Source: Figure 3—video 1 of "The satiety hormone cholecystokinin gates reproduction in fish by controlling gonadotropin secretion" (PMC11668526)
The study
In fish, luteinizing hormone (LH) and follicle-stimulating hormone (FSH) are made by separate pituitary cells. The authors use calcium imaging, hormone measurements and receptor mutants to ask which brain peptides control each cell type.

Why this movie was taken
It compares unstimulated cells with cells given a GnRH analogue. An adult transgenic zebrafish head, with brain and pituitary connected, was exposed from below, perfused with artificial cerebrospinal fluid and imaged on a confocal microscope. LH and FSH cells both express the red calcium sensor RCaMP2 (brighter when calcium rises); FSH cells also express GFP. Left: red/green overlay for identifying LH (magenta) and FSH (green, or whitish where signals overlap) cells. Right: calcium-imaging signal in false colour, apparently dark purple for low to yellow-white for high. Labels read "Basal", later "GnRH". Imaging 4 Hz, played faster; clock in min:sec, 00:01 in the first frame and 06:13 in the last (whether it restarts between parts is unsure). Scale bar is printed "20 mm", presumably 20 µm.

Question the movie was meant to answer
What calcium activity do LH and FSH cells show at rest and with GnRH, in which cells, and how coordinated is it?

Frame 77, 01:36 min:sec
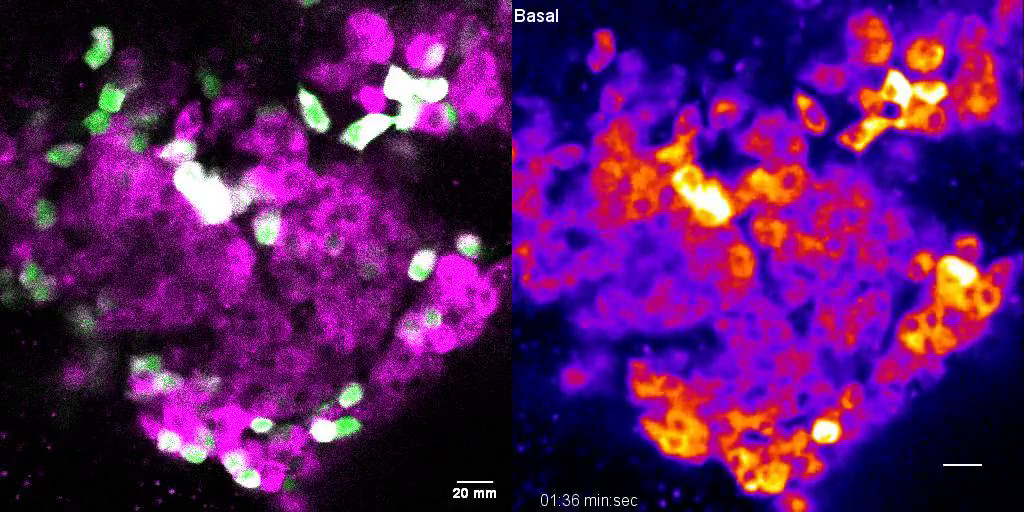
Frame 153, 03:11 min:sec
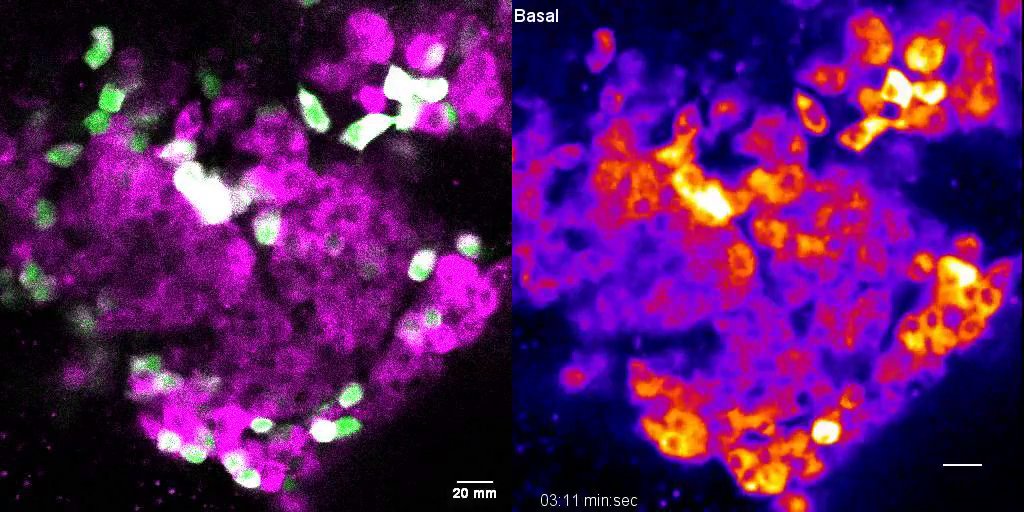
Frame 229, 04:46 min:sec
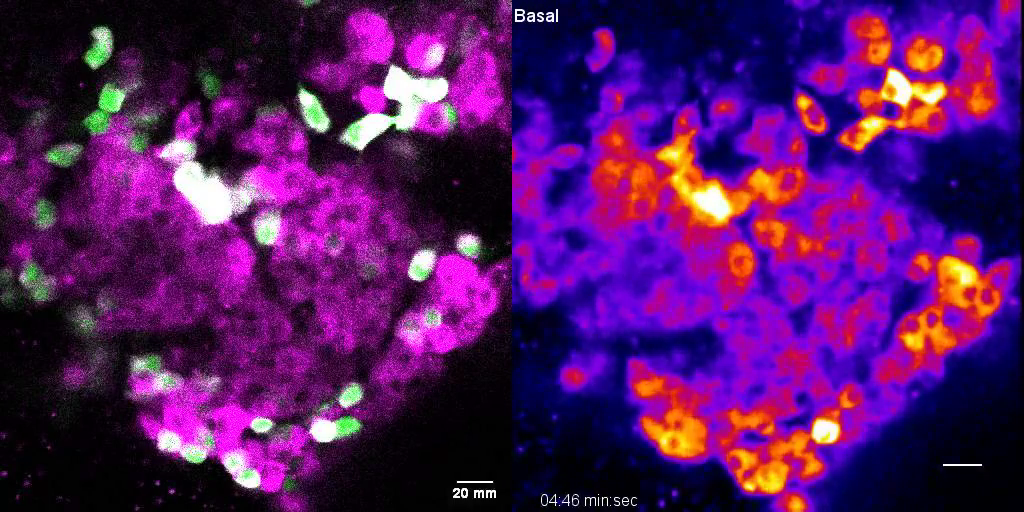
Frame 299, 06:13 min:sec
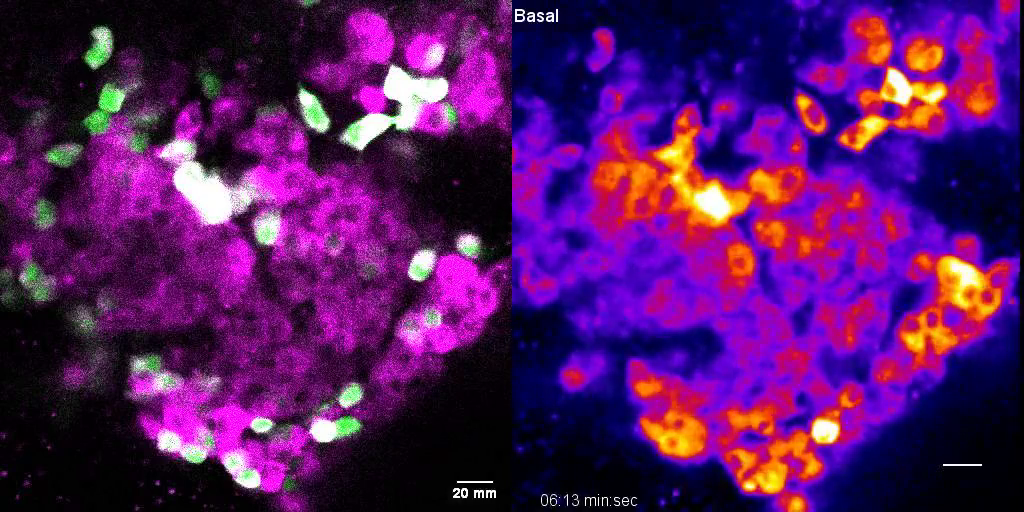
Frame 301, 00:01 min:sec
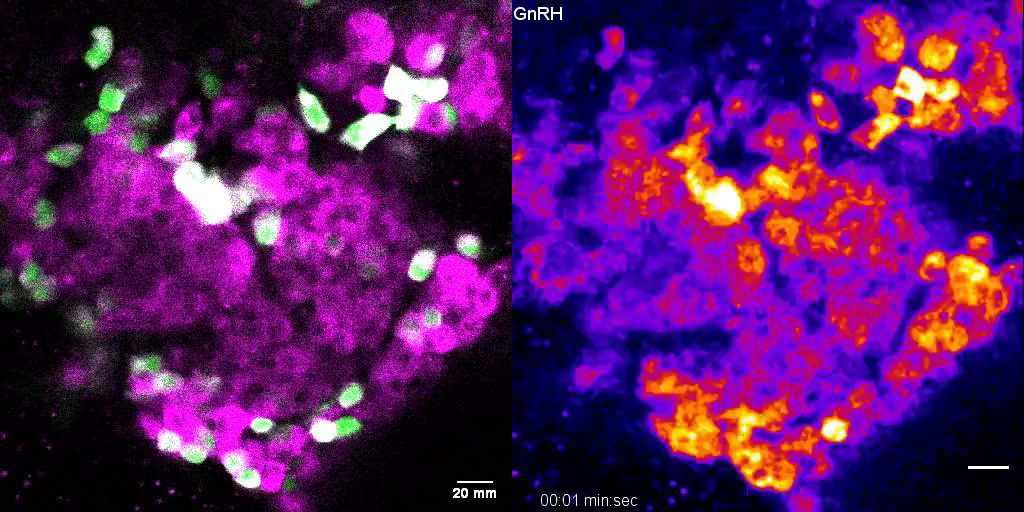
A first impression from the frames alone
LH assemblies with unaligned spikes appear to share the timing of their burst starts. By the notes, two separate episodes show near-joint burst onsets. At about 01:41-01:44 the cluster across the gap, the near half and the lower cluster all begin firing. At about 05:16-05:18 the near half, adjacent marginal cluster and lower cluster restart after a long silence. The near half and adjacent marginal cluster also stopped within about 12 s of each other (04:10-04:22). Individual spikes still do not match between assemblies, and membership differs between episodes. Inference: a slow permissive signal (peptide from hypothalamic axons, an extracellular messenger, or weak electrical links) may gate bursting, while local coupling times the spikes. With only two or three episodes and several assemblies, chance is a real alternative.

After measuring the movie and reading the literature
Separate hormone-cell groups sometimes start bursting together
In one unstimulated zebrafish pituitary, three or four of six separate groups of LH cells left silence within 4 to 9 seconds of each other on three occasions, although their single spikes did not match; 14 of 25 burst starts fell outside those occasions, and chance is not excluded.

The decisive tests could not be run: raw 4 Hz traces, more unstimulated glands, gap-junction block and brain disconnection. What follows rests on one gland and one six-minute recording.

LH cells here form local assemblies. Segmenting by correlation alone recovered a far half, near half, marginal cluster, lower cluster and groups across a tissue gap. The authors show these assemblies in this gland and describe synchronised small groups. That part is published.

The reported joint starts are visible. Of six groups, four left silence between 0:46 and 0:56, four between 1:37 and 1:45 and three between 5:14 and 5:19. The marginal cluster was already firing in the second episode, and the gap groups stayed silent in the third. Members change each time. These episodes hold 11 of 25 burst starts; 14 fall elsewhere. Single spikes do not line up: correlation is 0.02 for near/marginal and marginal/lower, and 0.28 for near/lower. Drift, focus and light spill do not explain the onsets.

Chance remains an equal rival. Twelve pairs of starts lay within 4 s where 6.0 were expected, but only 7 of 12 settings gave p below 0.05 for six groups, and 4 of 12 for eight or nine groups. Slow activity envelopes agreed beyond shifted copies for whole sets (p = 0.007 to 0.025), yet none of six single pairs did, and only two of six pairs passed for onsets. The onset test is weak: two halves of one assembly passed in one of two positive controls. With so few slow cycles, the p-values are also optimistic. The far half showed no link to the near half, but only 0.20 coincidences were expected, so its exclusion is unproven.

None of five other movies shows joint restarts of LH groups. One gives a hint: in Figure 3-video 2, ten of twenty regions, LH and FSH mixed, fired within 30 s (p = 0.004), but as isolated transients. The rest were unsuitable.

A slow state shared by part of the LH population is about as likely as chance. Its cause is untested. Gap junctions between fish LH cells are known (PMC4815020); the attached brain and flowing bath are alternatives. The paper plots this gland's heat map and matrix without, in the passages read, remarking on shared burst starts; Figure 4-figure supplement 1 was not opened. What is left as new is only the timing between assemblies. The basal recordings the authors already hold, tested against shifted copies, would settle whether it is real.

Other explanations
1. Chance overlap of independently bursting groups, about 45%. For: the negative settings and pairs above. Against: envelope p = 0.003-0.025 for the larger sets, and p = 0.02-0.06 with any one episode removed.
2. Weak gap-junction links (a form of the shared signal). For: LH coupling known in fish (PMC4815020); near/lower fast correlation 0.28. Against: gap group, across a tissue gap, takes part in two episodes. Untested.
3. Neural peptide or perfusion change (another form). For: brain attached and ACSF flowing. Against: no field-wide onset. The far half pulses about 20 times in 6 min, with pulses near 97 and 319 s, so it can neither support nor exclude a shared input. Untested.
4. Motion, focus, registration or display, <5%.
5. Light spill from the near half into the lower cluster, about 5%; the onsets survive regression and the lower cluster leads by about 2.5 s at 1:42.

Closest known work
PMC11668526 (source, opened in passages, Methods and the figures listed): same gland and local assemblies. Left as new: timing of burst starts between assemblies.
PMC4815020 (Golan 2016; nearest other paper, opened in passages): fish LH cells form a contact network; dye passes to neighbours (at most 4 labelled cells) and gap-junction blockers abolish the LH response to GnRH. It cites medaka work on synchronised LH calcium, which I did not open. Same: LH coupling. Differs: the passages read do not compare spontaneous burst starts between clusters.
Abstracts only, not opened: PMC10826967 and PMC9299381 (models of coupled bursting pituitary cells), PMC11475256 (folliculostellate network); PMC7842944 (medaka Lh cell extensions).

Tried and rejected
Motion, focus and registration as the cause. Light spill. A single episode driving the result: 2 of 3 removals stay below 0.05, the third is 0.058. Far half as a negative control: withdrawn, since only 0.20 coincidences were expected. Joint stopping: only loose, 10-20 s. Replication after GnRH and in the other movies: none clear. Six literature searches found no report of shared burst starts between LH clusters; the tool covers open titles and abstracts only. The read of PMC10826967 failed when calls ran out.

